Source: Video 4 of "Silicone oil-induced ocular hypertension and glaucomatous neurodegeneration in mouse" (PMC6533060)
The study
The authors inject silicone oil into the anterior chamber (the fluid space between cornea and iris) of one eye in living C57BL/6J mice, as a possible model of the secondary glaucoma sometimes seen in people after retinal surgery with silicone oil. They follow eye pressure, vision, retina and optic nerve over weeks.

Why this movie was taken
It is part of the basic description of the model, and looks at an oil-injected eye in connection with dilation of the pupil. About 2 µl of oil was injected through the cornea, until the droplet covered most of the iris. The movie is a single-panel colour close-up of the eye from outside. No dye or fluorescent marker is mentioned. How the pupil was dilated, the anaesthetic, and whether dilation happens before or during the clip are not stated for this movie. There is no printed clock, scale bar or label; frame interval and scale are unknown.

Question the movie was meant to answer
In an oil-injected eye, what happens to the oil droplet relative to the pupil and iris in connection with pupil dilation, if anything?

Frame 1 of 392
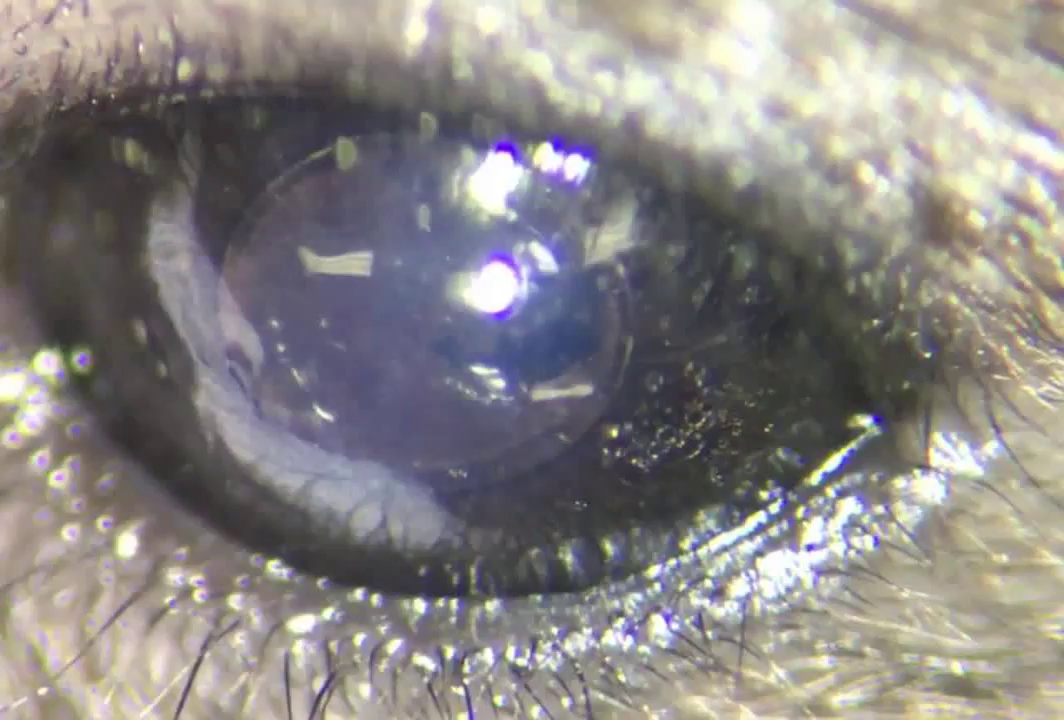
This is the front of a living mouse eye, where a fluid circuit passes through the pupil. Normally the ciliary body, hidden behind the iris, secretes aqueous humour, which slips between lens and iris, through the pupil into the anterior chamber, and leaves mainly through the trabecular meshwork and Schlemm's canal at the iris-cornea angle. The iris controls the opening: its sphincter muscle narrows the pupil and its radial dilator widens it. An oil droplet, immiscible with aqueous, could act as a plug if it covers the pupil, trapping fluid behind the iris and pushing the iris forward. Widening the pupil past the droplet's edge might restore the passage, so the relation between droplet, pupil and iris margin is what is being tested.

In this opening frame, a smooth, thin, nearly circular rim spans much of the exposed eye, as expected for an oil droplet rounded by surface tension. Inside it, well off-centre, lies a smaller dark zone that is probably the pupil, with a narrow brownish strip of likely iris between it and the rim. Haze hides the dark zone's opposite border, so its full width is uncertain. A pale, textured crescent lies beside the rim, with a pinkish tongue and dark slit at its inner edge; it may be limbal tissue, altered iris or corneal opacity. Pressure and fluid flow cannot be seen directly.

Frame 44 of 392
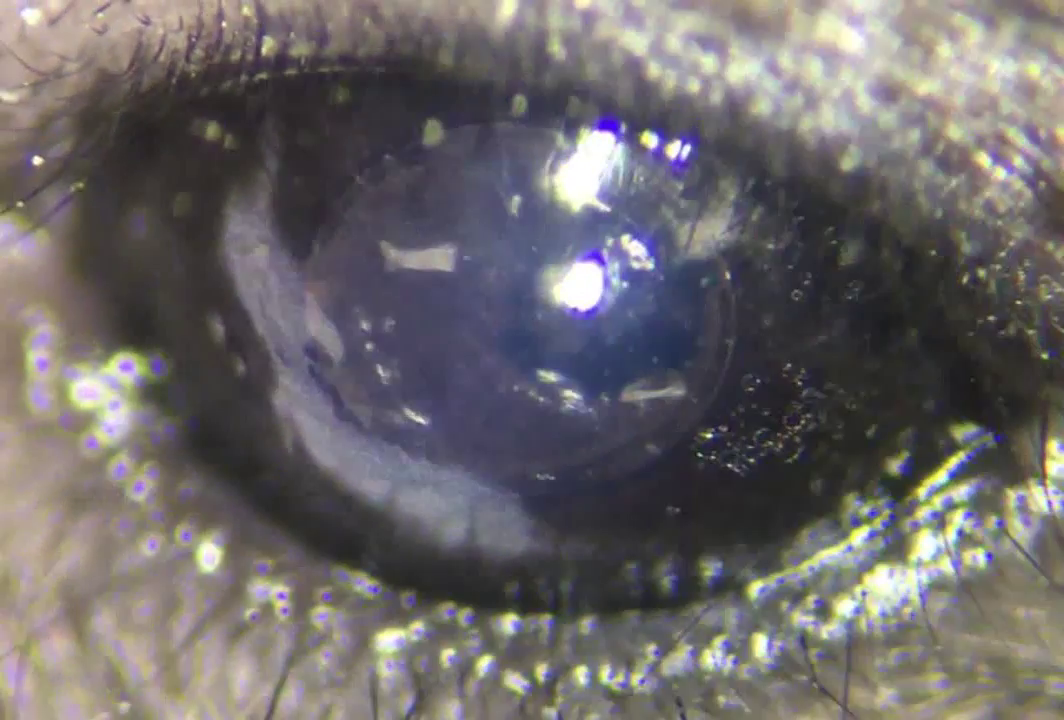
The pupil is probably already opening beneath the oil. The dark zone inside the rim widens over this interval from about two fifths to nearly half of the droplet's width, spreading toward the pale crescent. Haze blurs that border, especially at the start, so the size of the change is uncertain. On the other side, a brownish strip, probably iris seen through the oil, still separates the dark zone from the rim. The droplet itself keeps its size and its position relative to the pale crescent and pinkish tongue, so the oil is not moving aside.

The sharper focus resolves a cluster of small round vesicle-like bodies beside the large rim. They may be satellite oil droplets that separated from the main volume, since oil in aqueous rounds up at any size, but bubbles in tear fluid or gel on the cornea would look much the same. They were already faintly present at the start, so they did not form now.

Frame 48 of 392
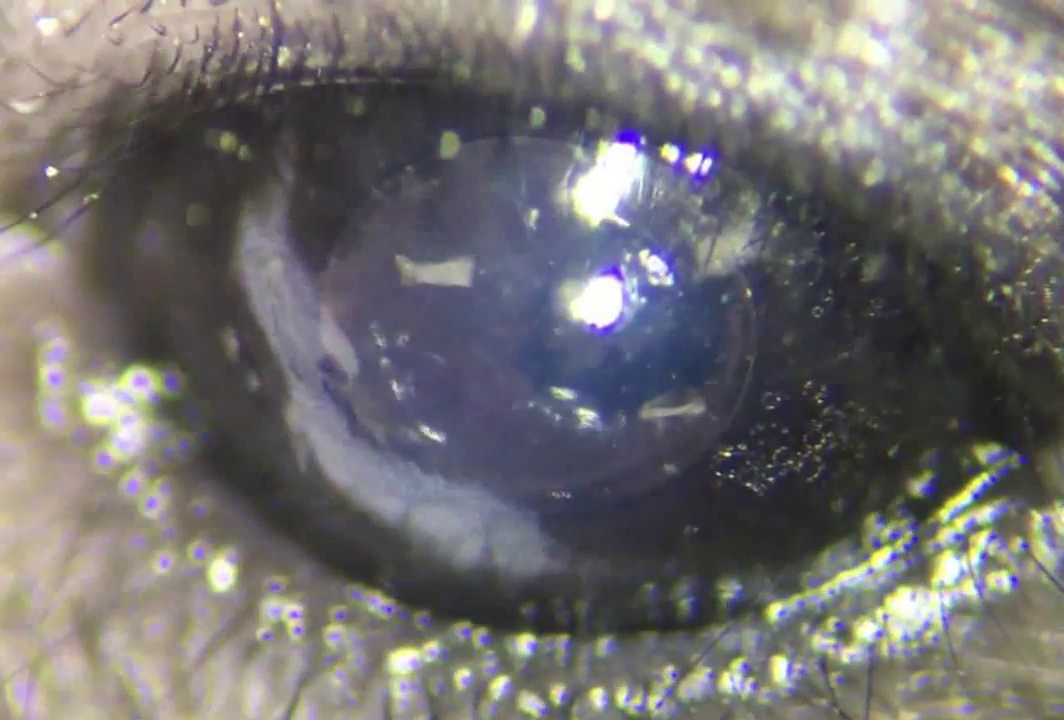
The oil droplet, iris region and surface of the eye hold their arrangement over this short interval. The only movement is an abrupt shared shift: eyelids, fur and eye move together, with brief blurring, before the same structures return to focus. Because the lids travel with the globe, this is not the eye rotating in its socket. It is more likely a head movement, perhaps a breath, or movement of the camera.

The small round bodies keep their places relative to each other and to the large rim through this jolt, neither drifting nor merging. They are probably held in place, either as oil beads resting against the iris or cornea or as bubbles in a viscous surface film, so their stillness does not settle which they are. The dark zone that is probably the pupil shows no further widening over these few frames, and the large rim keeps its size relative to the pale crescent, so the oil has not shifted.

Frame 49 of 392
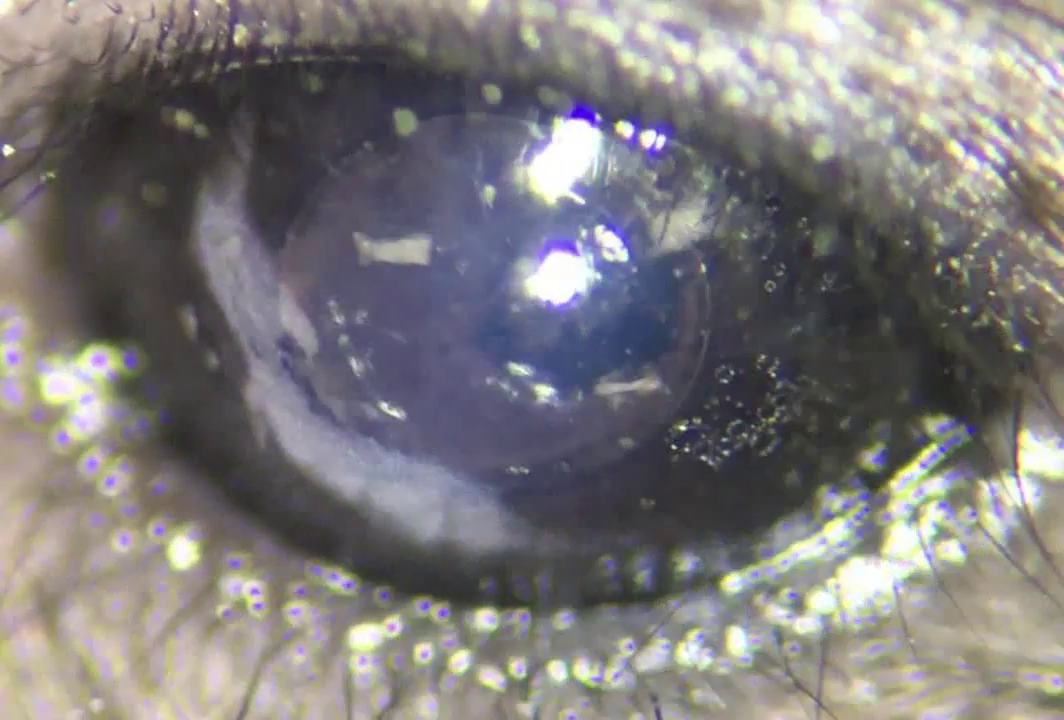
The droplet, iris region and ocular surface did not visibly change in this single-frame step. Globe, lids and fur all jumped together by about the same amount, which continues the head or camera movement noted earlier. The corneal highlights kept their place over the rim and pale crescent, further evidence that the globe did not rotate in its socket.

The large rim keeps its diameter and its contact with the pinkish tongue, and the small round bodies beside it keep their pattern. The probable pupil keeps its width, a little under half that of the droplet, and a brownish strip still separates its margin from the rim on the side facing the small bodies, so the oil seems to cover it there. Iris muscle is smooth muscle, and drug-driven dilation is slow: in a later study of this model, repeated 1% tropicamide drops took about 10 minutes to dilate the pupils fully (PMC8079709). One frame is therefore too short to show it, and stability here says little about whether the pupil is still opening.

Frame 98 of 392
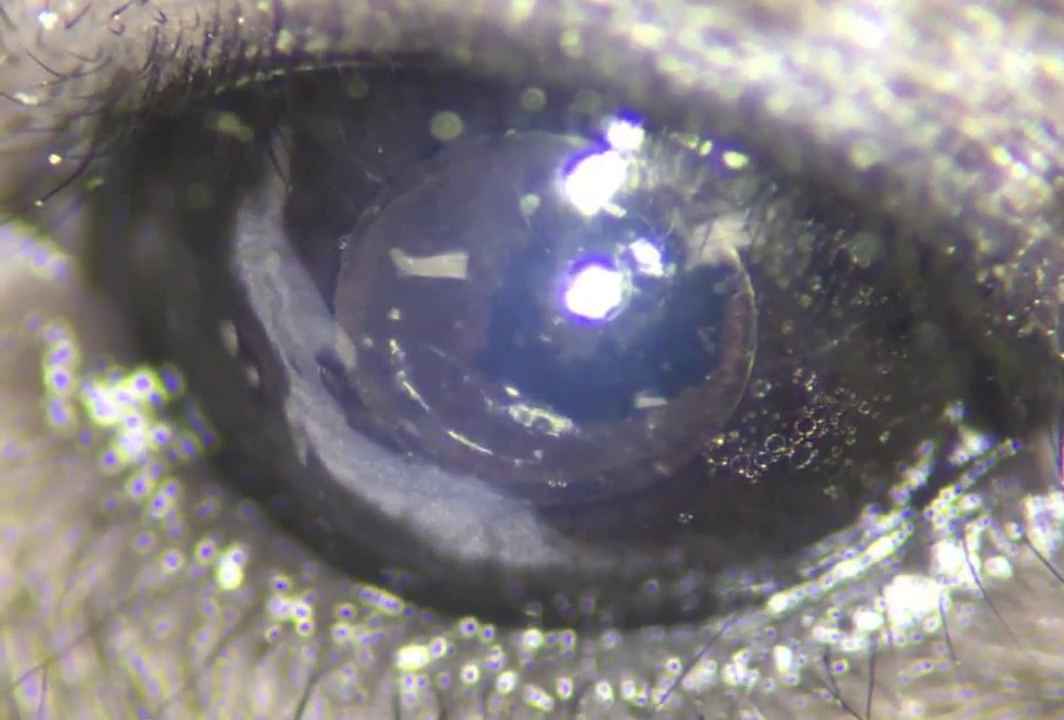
The pupil is dilating beneath the oil, which still covers its whole visible part and rests its edge on the iris. The dark zone grows steadily over this interval, from a little under half of the droplet's width to nearly three fifths, while the droplet keeps its diameter. The gradual growth continues through changes in focus, so it is not just a sharpening border; the radial dilator is probably pulling the margin outward as the sphincter relaxes.

Sharper focus now separates two nested borders: the thin outer rim, and inside it the curved edge of the dark zone. The brownish band between them looks like pigmented iris seen through the oil, making the dark zone the pupil with the lens behind it. This argues against the earlier alternative that the outer rim was a widely dilated pupil margin.

The pupil sits off-centre, with only a narrow strip of iris between it and the droplet's edge on the side facing the small round bodies. If the oil seals against the iris, aqueous would probably be held behind it; dilation would open a path there first. The bead cluster is essentially unchanged.

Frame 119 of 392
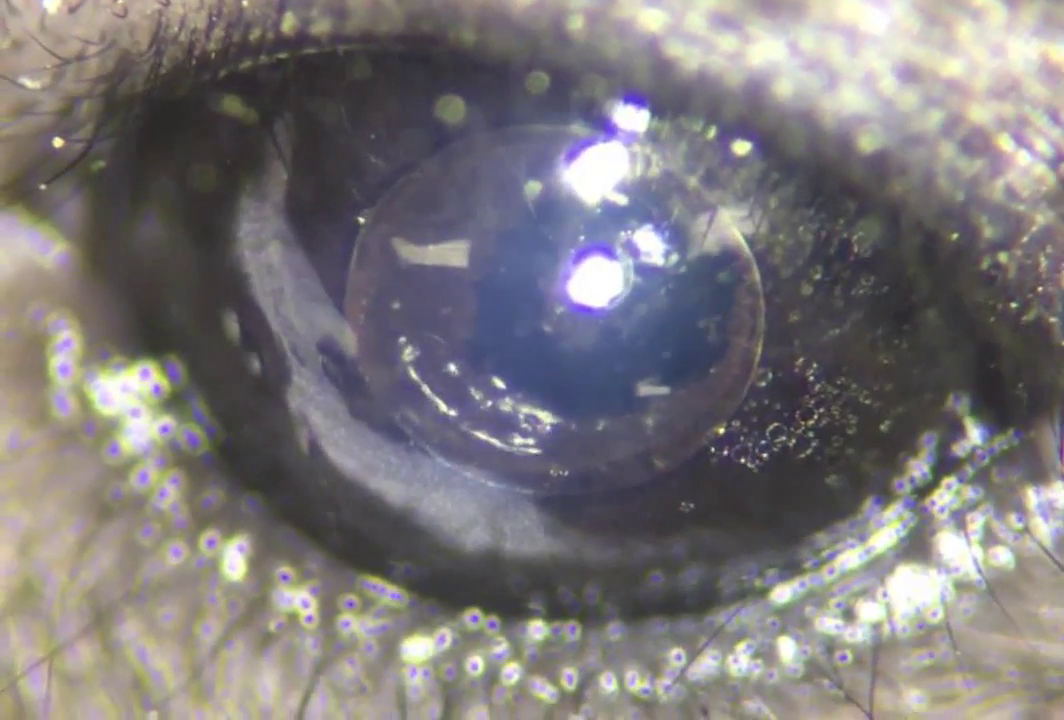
The pupil keeps opening beneath the oil: it widens by about a tenth over this interval, reaching further across the iris toward the pale crescent, while its opposite margin still lies just inside the droplet's edge. The widening continues at the earlier pace, as expected if the radial dilator is overcoming the sphincter.

The oil still covers the visible pupil, with a brownish strip of iris between the two borders. The droplet's diameter hardly changes; surface tension and the available volume largely set it, so a widening pupil would not stretch it. The rim sits very slightly further from the crescent, and glints inside it have rearranged, possibly because the oil rocked or its contact with the moving iris changed, but a small change in viewing angle would do the same. No open aqueous path past the droplet is visible.

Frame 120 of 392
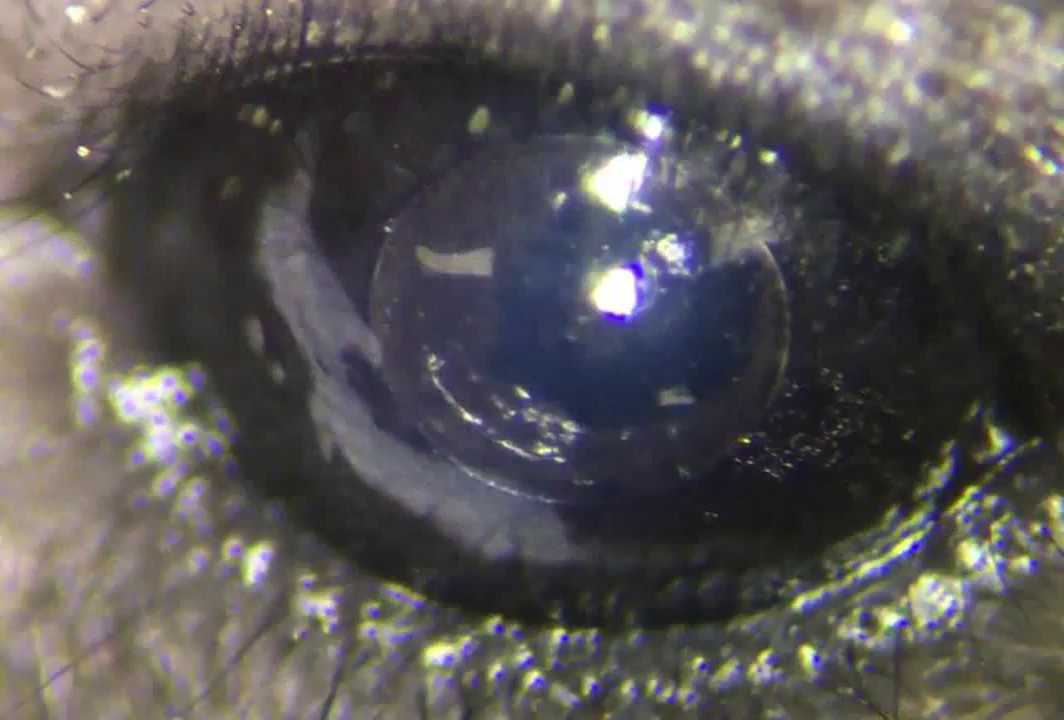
The pupil, iris and oil droplet did not measurably change in this single-frame step. Globe, lids and fur shifted together by about the same amount, so this is another movement of the head or camera, not the eye turning in its socket or the oil sliding over the iris. The droplet keeps its width and its distance from the pale crescent and pinkish tongue, and the pupil keeps its place within the rim.

The strip of iris between pupil margin and droplet edge therefore persists on the side facing the small round bodies, and the oil still appears to cover the visible pupil. Those bodies look more like points than rings, but the cluster stays put and a focus change explains this, so they have not visibly merged or burst. The dilation seen over the preceding frames adds too little in one frame to register, as expected for smooth muscle.

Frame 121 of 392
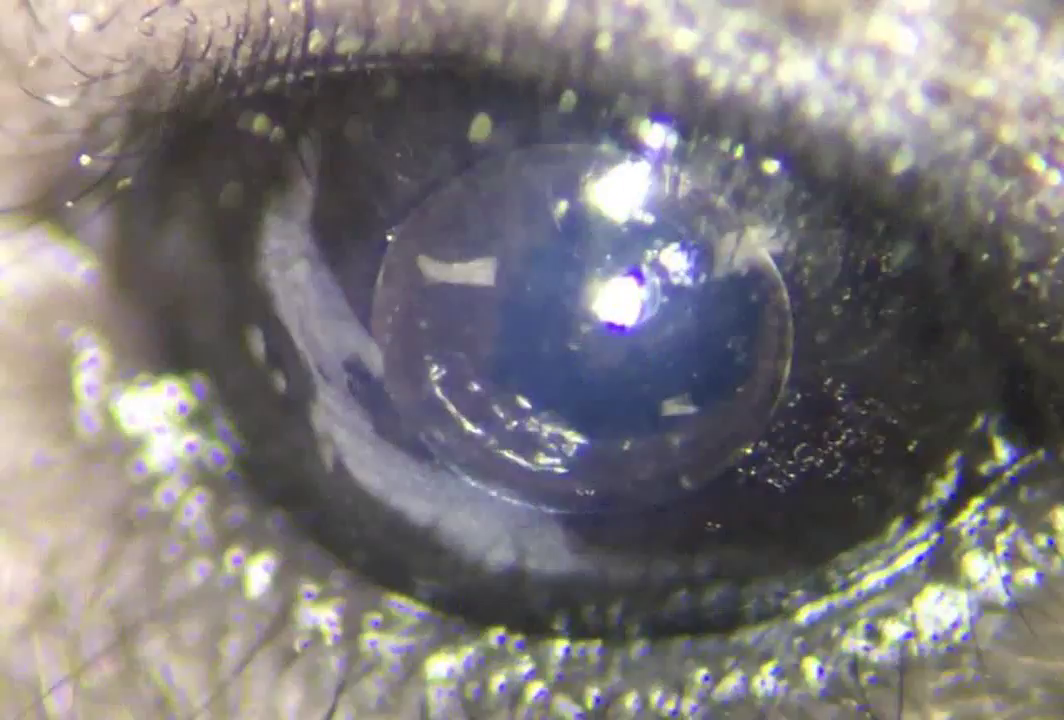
The pupil, iris and oil droplet did not measurably change over this single-frame step. Lids, fur and globe share one small displacement, and the droplet keeps its width and its position against the pale crescent and the pinkish tongue.

The brighter exposure lifts the brownish iris out of shadow, so the strip between the pupil margin and the droplet's edge can now be followed as a band around the side facing the small round bodies and toward the lower lid. This supports the reading that the oil overlaps the iris there and still covers the visible pupil, with no open path for aqueous on that side. Whether the oil actually seals against the iris cannot be seen.

Several of the small bodies again look like rings in the same cluster, which confirms that their point-like look one frame ago was optical, not merging or bursting. The pupil is now a little under two thirds as wide as the droplet.

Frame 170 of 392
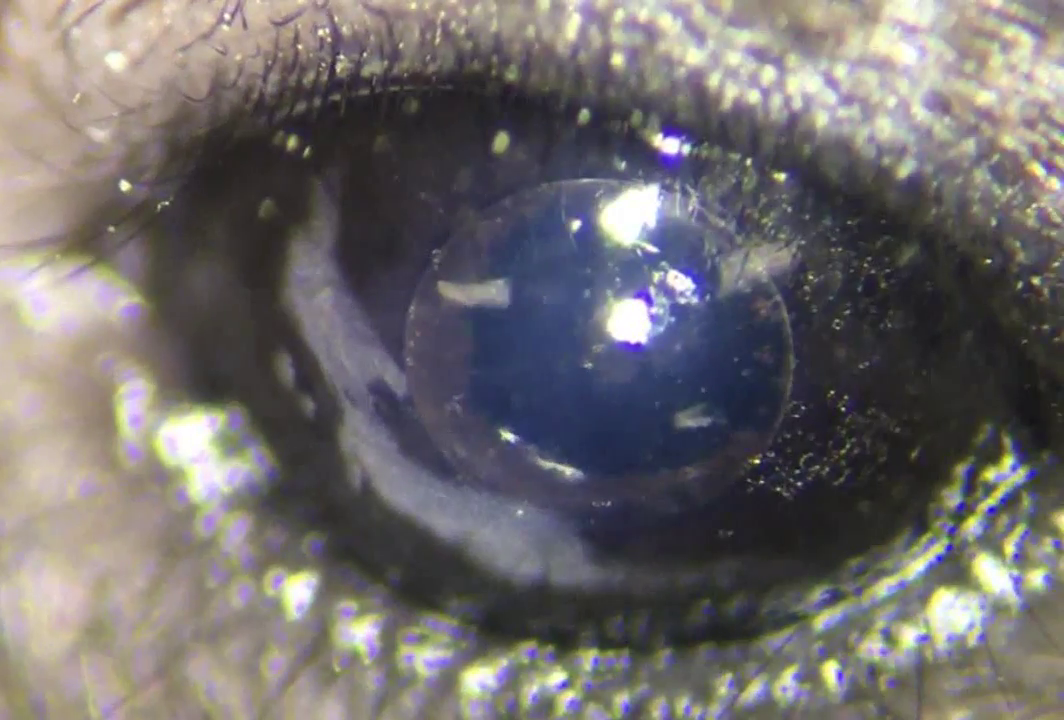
The pupil keeps dilating beneath the oil and now spans about four fifths of the droplet's width. The dark zone spreads outward, mainly toward the pale crescent and the lower lid, and the brownish iris strip on the crescent side thins to about half its width. The thinning is steady and continues through changes in focus. The dilator muscle is probably pulling the iris margin outward as the sphincter relaxes. The trigger, such as drops or anaesthesia, cannot be seen.

The droplet does not spread with the pupil, so its overlap with the iris shrinks. Its outline even becomes about a tenth narrower. Part of this is a slightly smaller view of the whole eye, but roughly half remains once that is allowed for, so the oil may be rounding up or settling backward into the wider opening; its diameter is not strictly fixed. The glints inside it shorten, consistent with a changing oil-iris contact.

Beside the small round bodies, the pupil margin nearly reaches the droplet's edge. No open path for aqueous is evident yet.

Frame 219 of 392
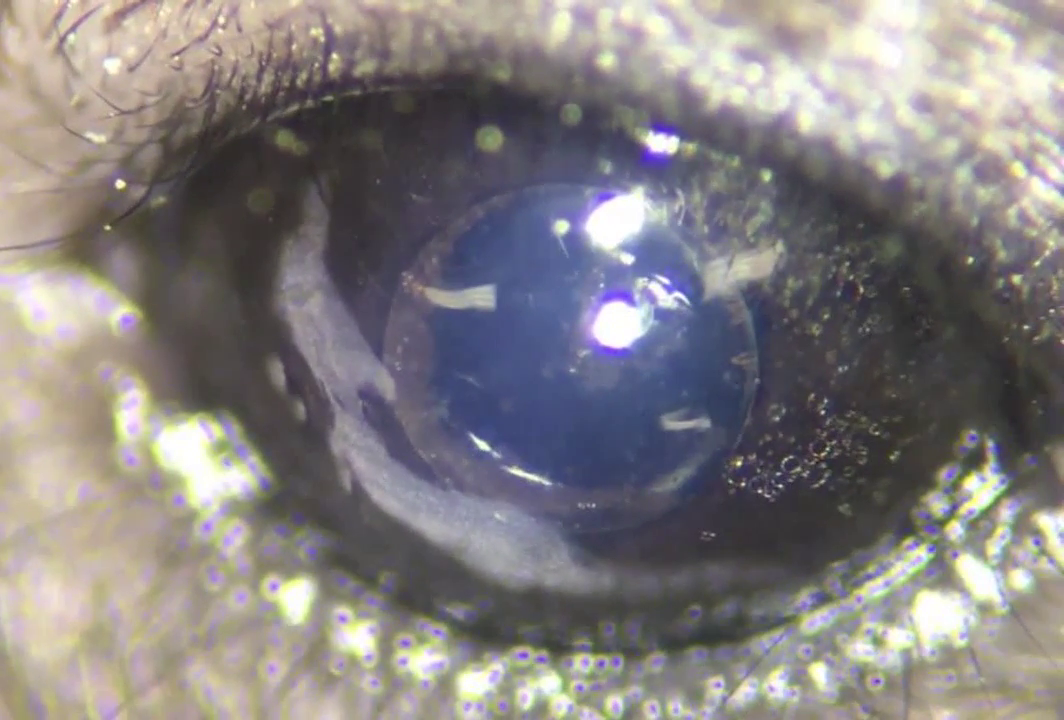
The oil now seems to leave part of the pupil uncovered on the side facing the small round bodies, where a thin bluish sliver, like the view through the pupil, appears just outside the droplet's rim late in the interval. Because the pupil is off-centre, the side with least overlap is uncovered first, as predicted. On the crescent side the pupil keeps dilating, and the overlapped iris strip thins by about another quarter.

Most of the sliver comes from the oil. Measured against the small bodies, the droplet's near edge draws back by about a twentieth of its width, more than the iris margin there visibly retreats, while its far edge hardly moves. The droplet has therefore narrowed a little and shifted a little as its iris support withdrew. The near edge began drawing back before any gap was visible, so flow through an opening is unlikely to have started it.

If the sliver is truly uncovered pupil, aqueous trapped behind the iris could now pass beside the oil, relieving the pupil block. Flow itself is invisible, and refraction at the oil's edge could exaggerate so narrow a gap; brownish tags just inside the rim, perhaps iris seen through that curved edge, show the view there is hard to read. Toward the crescent and lower lid, oil still overlaps iris.

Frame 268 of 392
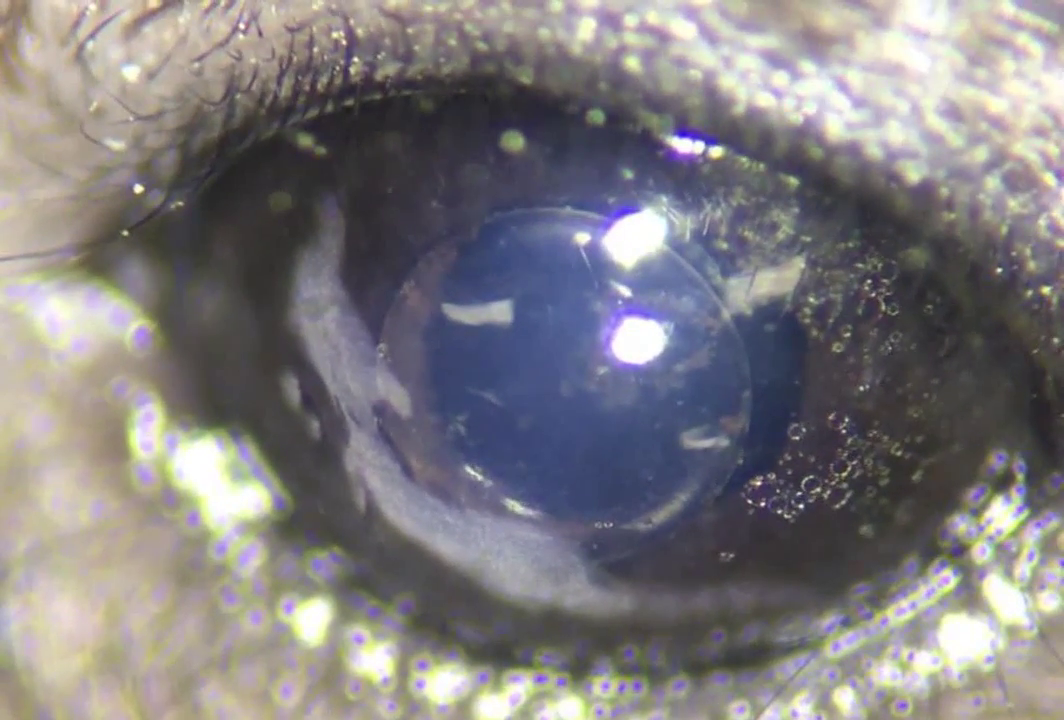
The dilating pupil has now clearly outgrown the oil on the side facing the small round bodies. The doubtful sliver widens steadily into a broad, darker crescent, probably the lens seen through aqueous alone, too wide to be only refraction at the oil's edge. The iris margin retreats there while the droplet slides the other way, until its rim crosses the pinkish tongue.

The droplet's width barely changes, so unlike its earlier slight narrowing this is a true shift of the whole droplet, and it contributes more to the gap than the iris does. The overlapped iris strip on the crescent side stops thinning, although the pupil is still widening there, because the oil moves the same way. Aqueous entering through the gap might be pushing the oil aside, but lost iris support or buoyancy could also shift it.

This opening would reconnect the chambers and relieve pupil block, although flow and pressure remain unseen. The small bodies hold their pattern as the iris margin retracts beneath them, which favours a position on or near the cornea over attachment to the iris.

